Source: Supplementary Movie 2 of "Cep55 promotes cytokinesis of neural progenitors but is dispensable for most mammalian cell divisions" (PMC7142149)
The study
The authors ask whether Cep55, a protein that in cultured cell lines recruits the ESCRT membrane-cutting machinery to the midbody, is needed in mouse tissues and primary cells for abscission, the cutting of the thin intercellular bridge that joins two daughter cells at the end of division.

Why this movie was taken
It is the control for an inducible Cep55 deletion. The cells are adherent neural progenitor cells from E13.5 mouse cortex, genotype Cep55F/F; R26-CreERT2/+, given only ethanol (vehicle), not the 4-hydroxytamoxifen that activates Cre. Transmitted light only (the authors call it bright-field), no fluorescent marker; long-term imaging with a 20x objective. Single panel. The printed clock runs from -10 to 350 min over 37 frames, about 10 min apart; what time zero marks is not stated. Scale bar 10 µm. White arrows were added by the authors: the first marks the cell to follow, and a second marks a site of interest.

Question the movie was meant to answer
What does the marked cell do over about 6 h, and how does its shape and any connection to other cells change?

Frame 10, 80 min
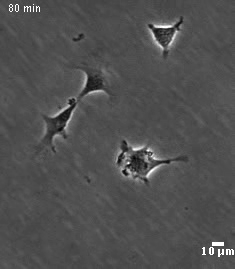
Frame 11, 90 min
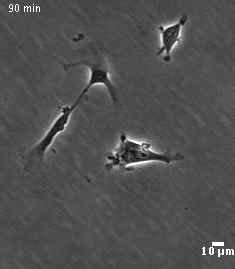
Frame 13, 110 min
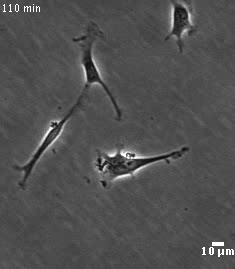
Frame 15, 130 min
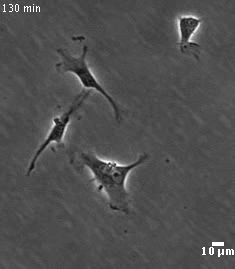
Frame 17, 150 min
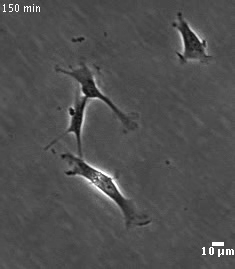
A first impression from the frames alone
The late link leaves a different side of the daughter from the division bridge, if the tuft is used as a landmark. Seen: at 70-110 min the division bridge starts right beside the tuft. At 120-150 min the tuft comes to lie on the flank. By 190-200 min the daughters have slid past each other, so the order along their axis is reversed. From 210 to 320 min the link leaves the opposite side of the tuft-bearing cell, with the cell body between tuft and link base. Inference: either the tuft or the bridge base moved over the surface, the cell rotated with its bridge, or the late thread is a new contact and not the original bridge. The notes said the trace was broken during contact. This adds a geometric reason to doubt continuity, and it affects any abscission time scored from the late thread.

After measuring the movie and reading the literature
Thread between sister cells changed sides after reunion
In one pair of sister brain progenitor cells that slid back past each other after dividing, the thread that later joined them left one sister on the side away from a surface clump that had first sat beside the division bridge; because that clump can move, this does not show whether the late thread is the original bridge or a new contact.

This is one sister pair in one movie. The tests that would identify the late thread need a midbody or membrane marker and faster frames, and cannot be run here. The continuity test failed its control, and daughter identity at 180-190 min was not settled by displacement or size.

What is seen is as follows. A dark tuft sits within 2-6 µm of the base of the division bridge in 5 of 5 frames from 70 to 110 min, 8-22° from it as viewed from the cell body. By about 140 min it is on the flank; 120 min is too early. The sisters meet at 150-180 min. In 7 of 7 frames from 190 to 250 min the link leaves the far side, 142-171° from the tuft. From 260 to 320 min the angle falls to 74-127°, with only 3 of 7 frames above 100°, so "opposite side" should stop near 250 min.

Two movements contribute. At 130-160 min the link keeps its bearing while the tuft turns. Between 160 and 250 min the link swings down with the sister while the tuft stays up-left. The tuft is also a poor landmark. It existed before the bridge, on a process that collapsed as the mother rounded up. In the knockout movie a similar clump sat beside a thin link and changed bearing by at least 70° in 11 of 12 steps, by sliding or by rotation of the cell. An intact, flexible bridge would be carried round by a passing sister. The side change alone is therefore weak evidence for a new thread.

Doubt about continuity remains for other reasons: a forked process tip at the sister's edge at 130-140 min, no traceable thread at 160-180 min, and no stable midbody-like node. I give the original bridge about 0.45, a new contact about 0.35 and a swap of identity about 0.2. These are judgements.

The paper's Fig. 5g places bridge arrowheads at 90 and 330 min and omits the reunion. The cell is scored only as separated, and the abscission durations I found concern fibroblasts, so the suggested effect on abscission times has no target that I found. The reversal was seen in 0 of 4 other movies opened; only Movie 3 showed a reunion (390 min), not measured for reversal. The nearest opened paper describes daughters approaching each other shortly before abscission. What is left as new is a single example of sisters passing each other. The observation is confirmed, if the tuft stayed on one daughter; the inference is partly supported.

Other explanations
The probabilities are my judgement from one pair, not measured. (1)-(3) are alternatives.
(1) SAME BRIDGE THROUGHOUT, base carried round by the passing sister: about 0.45. For: short dark neck at 190-200 min and a dark node on the link at 260 min. Against: thread not traceable at 160-180 min; nodes jump between frames, so no midbody is tracked.
(2) OLD BRIDGE CUT BEFORE OR DURING REUNION, late thread a new contact: about 0.35. For: forked, lamella-like process ending at the sister's halo at 130-140 min; more than one strand at 220-240 min; published daughters approach each other shortly before abscission. Against: no break is seen.
(3) IDENTITY SWAP at 170-190 min with the tuft, which lies in the cleft at 170 min, passed to the sister: about 0.2. For: displacements fit equally; size does not separate the cells. Against: the trailing fibre would have to change cells too.
(4) WHOLE-CELL ROTATION with tuft and bridge fixed on the surface: below 0.05 as sole cause, because their separation changes by over 120°. Rotation may contribute at 130-160 min.
(5) Stage drift or spliced frames: excluded as the cause.

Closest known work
NEAREST: PMC9730121 (opened, passages, review): daughters stop moving apart and migrate towards each other, tension drops, abscission follows in 10-15 min. Same: sisters coming back together. Differs: HeLa with a tubulin marker; in the passages read, no passing of sisters and no late thread. 
PMC6997949 (opened, passages, review): a tube drawn out when touching cells part resembles an intercellular bridge in live optical microscopy. Same ambiguity; not about sisters changing sides.
PMC7142149 (opened, source): same cell, bridge label at 90 and 330 min, no comment found on reunion.
PMC9603694 (opened, passages, review): mean 47 min from midbody formation to microtubule disassembly in E13.5 cortex explants; a different endpoint from membrane cut, so only a loose comparison with a thread at 330 min.
PMC5823655 (abstract only): tension-induced abscission in fibroblasts.
LEFT AS NEW: one example of sisters passing, with the link changing sides relative to a movable clump. Four searches showed no such description in titles and openings; that is a limited search.

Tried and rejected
Minimax dark-path continuity: failed its control, 3 of 4 unconnected trials scored 78-99 like real links. Dark area, mass and texture for identity: overlap. Nearest-body assignment: 21.7 versus 22.6 µm, undecided. Following dark nodes as a midbody: no stable track. Background registration at frames 15-20: spoiled by a cell in the window. First draft said no other movie shows a reunion: wrong, Movie 3 shows one at 390 min. First draft also gave most of the angle change to the sister's movement: narrowed, because the 130-160 min step is the tuft or cell turning.

